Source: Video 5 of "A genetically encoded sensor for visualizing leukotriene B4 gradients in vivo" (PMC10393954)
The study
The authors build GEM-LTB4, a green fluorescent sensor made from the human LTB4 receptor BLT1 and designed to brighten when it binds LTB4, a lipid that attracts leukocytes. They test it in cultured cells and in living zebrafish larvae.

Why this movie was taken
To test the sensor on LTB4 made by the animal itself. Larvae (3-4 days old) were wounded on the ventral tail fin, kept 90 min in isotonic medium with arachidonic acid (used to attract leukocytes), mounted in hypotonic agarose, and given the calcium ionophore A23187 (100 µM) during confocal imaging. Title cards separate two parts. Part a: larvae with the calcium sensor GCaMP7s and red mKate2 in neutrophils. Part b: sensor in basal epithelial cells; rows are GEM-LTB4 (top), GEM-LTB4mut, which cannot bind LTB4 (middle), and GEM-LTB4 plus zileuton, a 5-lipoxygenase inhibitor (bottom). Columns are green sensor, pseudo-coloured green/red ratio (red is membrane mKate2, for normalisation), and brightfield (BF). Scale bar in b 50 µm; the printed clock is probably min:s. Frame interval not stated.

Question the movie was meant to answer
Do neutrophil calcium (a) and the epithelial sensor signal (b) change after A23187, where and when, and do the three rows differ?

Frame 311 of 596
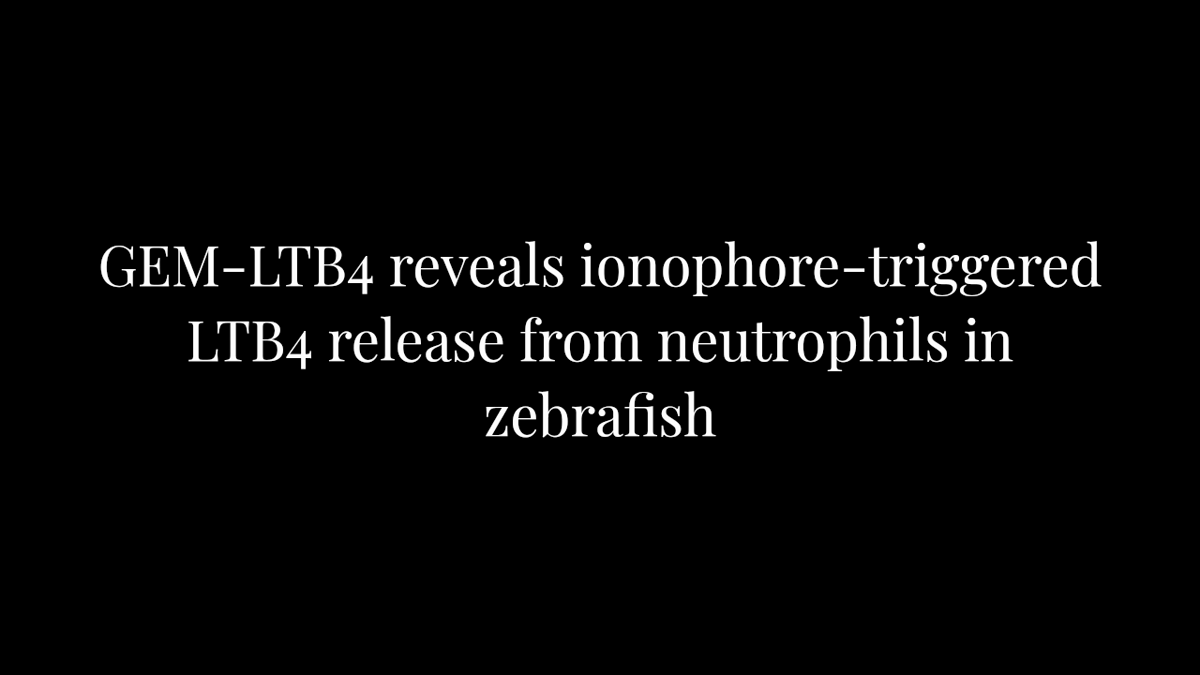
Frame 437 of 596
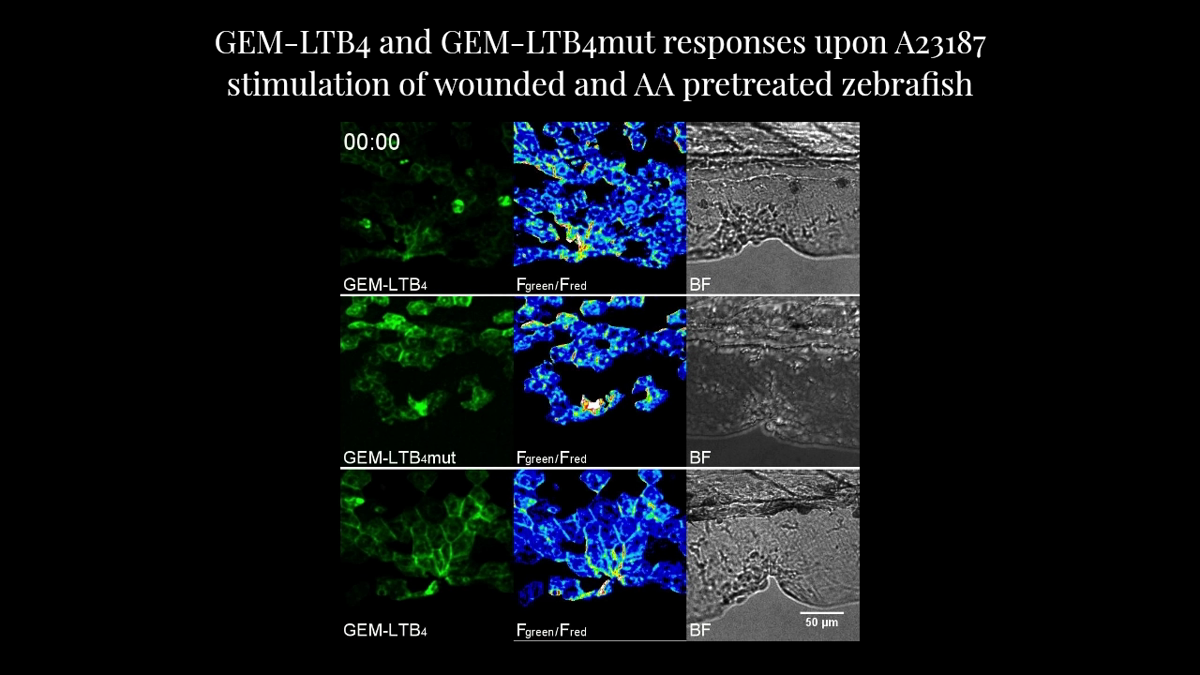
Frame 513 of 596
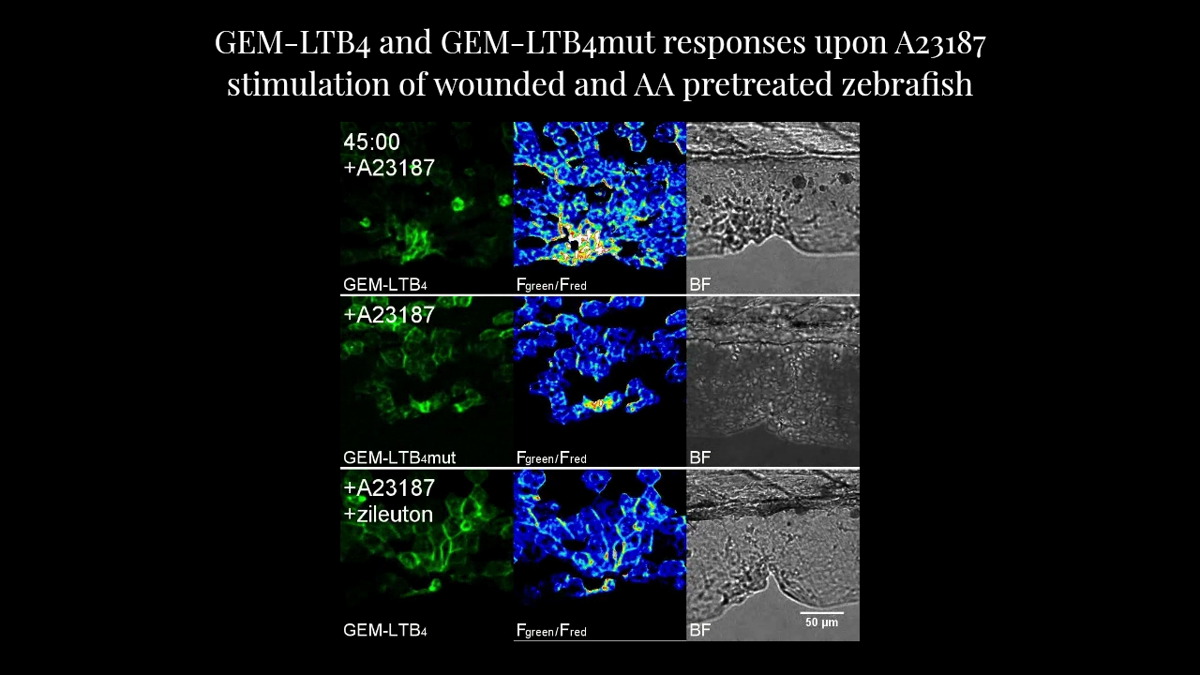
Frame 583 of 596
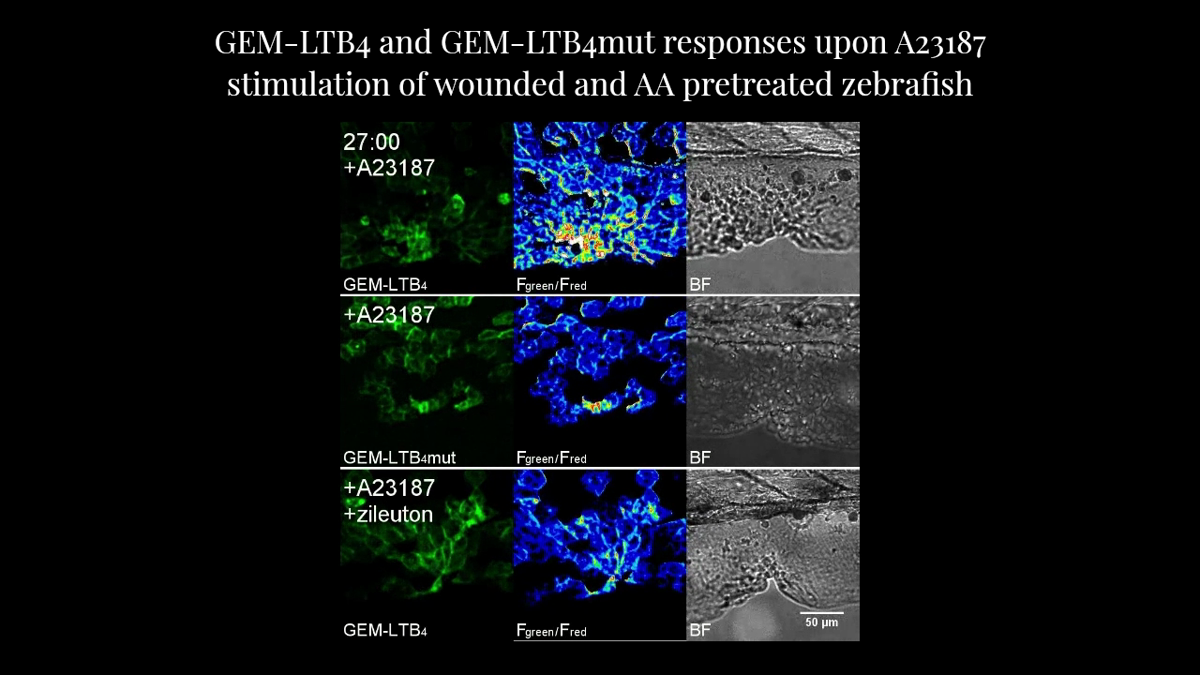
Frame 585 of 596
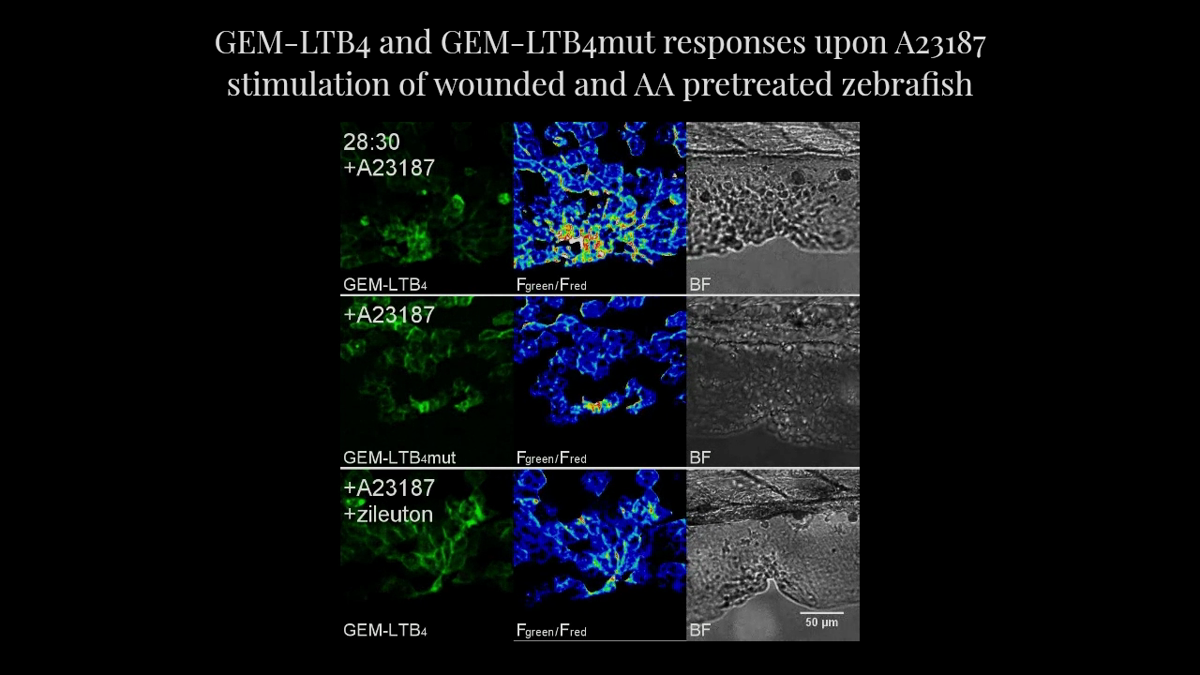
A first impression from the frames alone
Notch tissue turns coarse and rounded well before the LTB4 sensor rises, so late drug arrival may not explain the lag. In brightfield, the granular notch cells already look coarser and more rounded by about 18:00-28:30. The GEM-LTB4 ratio stays near its start until about 40:30, then climbs steeply by 45:00-48:00. In part a, neutrophil rounding followed their calcium rise. If the part b coarsening is the same response, the ionophore was acting 10 min or more before LTB4 became detectable. The lag would then lie in synthesis, export or build-up to the sensor's threshold, or in a second trigger such as swelling. Earlier notes left slow drug entry as an equal option.

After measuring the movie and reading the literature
LTB4 signal rises well after neutrophil calcium should
In the one sensor fish shown, cells at a fin wound quiet down within about 30 minutes of a calcium-raising drug, but the LTB4 signal appears only at about 42 minutes, during a second movement of the wound tissue that is also seen in a fish whose LTB4 synthesis is blocked.

What cannot be tested comes first: no movie shows neutrophil calcium and LTB4 in one larva, there is no vehicle row, and each condition is one larva.

The first reader proposed that wound-notch cells coarsen and round up by 18-28 min, before the LTB4 sensor rises at about 40 min, so that late ionophore arrival may not explain the lag.

The late sensor rise is real. Notch green is flat to 39 min, lifts at 40.5-42 min and about doubles, in one of one GEM-LTB4 larva and in neither the mutant nor the zileuton larva. The paper's three-larva average shows a sharp onset near 45 min.

The early rounding is not confirmed. It is visible by eye, but coarse contrast grows as much in an uninjured patch, and texture coherence does not fall until 48 min. Loss of motion is a better sign. Notch movement falls by about half in the GEM larva and more under zileuton between roughly 10 and 28 min, but little in the mutant (two of three). In the separate calcium larva, notch neutrophils brighten from 15-16 min and saturate by 21-24 min; they are fully round only at 46-50 min. Brightfield in that larva shows no clear matching quieting. That ionophore was acting ten minutes before LTB4 was detectable is therefore likely but inferred.

A second event was missed. As the sensor lifts, the GEM notch moves again, peaking at 45 min, with edge sharpening and new round bodies. The epithelium shifts while the muscle stays still, which argues against a stage jump. The zileuton larva moves similarly at 45-51 min without a sensor rise. LTB4 is thus not needed for the movement, and movement alone does not fake the signal. The mutant shows no distinct burst.

A causal link is weak. About 23% of GEM time points after 22 min count as moving, so overlap by chance is easy, and a burst at 64-66 min brings no sensor rise. Swelling, contraction and lysis were not measured. Staged drug entry, reaching the dense cell mass at about 40 min, remains as good an account. The sharp step argues against slow build-up, and the sensor's sub-second response removes it as the cause.

The nearest paper opened, PMC7372224, reports ionophore calcium flux within minutes, arrest and correlated 5-lipoxygenase translocation. I found no report of this lag or the coincident movement. It is a lead for an experiment imaging calcium, movement and LTB4 together with a vehicle control.

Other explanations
1. Slow, staged drug entry, reaching the dense cell mass only at about 40 min. For: part a calcium spreads outward from the notch over about 15 min; GEM and zileuton movements have similar timing. Against: part a notch cells saturate by 21-24 min, but that cluster is sparser, so this is not excluded. 0.35.
2. Build-up of LTB4 to sensor threshold. For: EC50 about 20 nM. Against: a sharp step after a flat, slightly falling baseline; a steep supply could still give this. 0.2.
3. Coarsening is focus, settling or leukocyte arrival. For: control patch changes as much, coherence does not change. Against: does not explain loss of motion. For the coarsening itself, 0.6.
4. Motion loss is mounting settling or the hypotonic shift rather than ionophore. For: no vehicle row; large shift at 3-6 min; the control patch also quiets early in GEM (0.15-0.21 to 0.04). Against: the notch decline runs on to about 28 min and parallels part a. 0.3.
5. Second movement and LTB4 onset coincide by chance. For: about 23% chance overlap, 64-66 min burst without sensor rise. 0.35.
6. The ratio rise is a tissue-shift artefact. Against: zileuton tissue moves more without a rise; green stays about doubled for 20 min. 0.05.

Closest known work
Nearest: PMC7372224 (Poplimont 2020; passages opened). Same: A23187 on wounded zebrafish larvae; calcium flux within minutes at the wound, later in distant cells, then arrest; correlated 5-LO translocation. Differs: 50 uM, no LTB4 sensor, no tissue movement described in what I read. What is left as new: sensor onset well after the expected calcium and arrest, and a second wound movement around that time that also occurs under zileuton.
PMC10393954 (source, opened): plots the about 45 min onset only.
PMC12916771 / PMC11661168 (abstract openings only): osmotic wound signal to cPLA2 and 5-lipoxygenase; a possible trigger, not a test.
PMC2365427 (abstract only): rat peritoneal eicosanoids peak as early as 5 min after A23187.

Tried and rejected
BF coarseness index: control patch changes equally. Coherence: no early rounding in GEM; the zileuton notch, where nothing coarsens by eye, drops from 0.39 to 0.33 by 12 min, so the index is not specific (output cut after that). Whole-field frame correlation in part a: stays 0.98-1.00 while fluorescence shows stalling, so insensitive and not counted. Part a high-pass decorrelation: a bump at 39-42 min, noisy and partly focus, and notch-centre movement shows no clear early quieting (0.10, then 0.15 at 15-16, 0.07 at 24 min), so it does not validate motion loss as an ionophore marker. Wound-edge tracing failed in mutant and zileuton. LUT inversion is approximate (GEM residual 38), so raw green was used for onset. GCaMP display saturates; circularity is affected by glow and merged cells. Video 4: no ionophore. Not run: vehicle control, same-larva calcium and LTB4 (no data exist in the paper's movies).

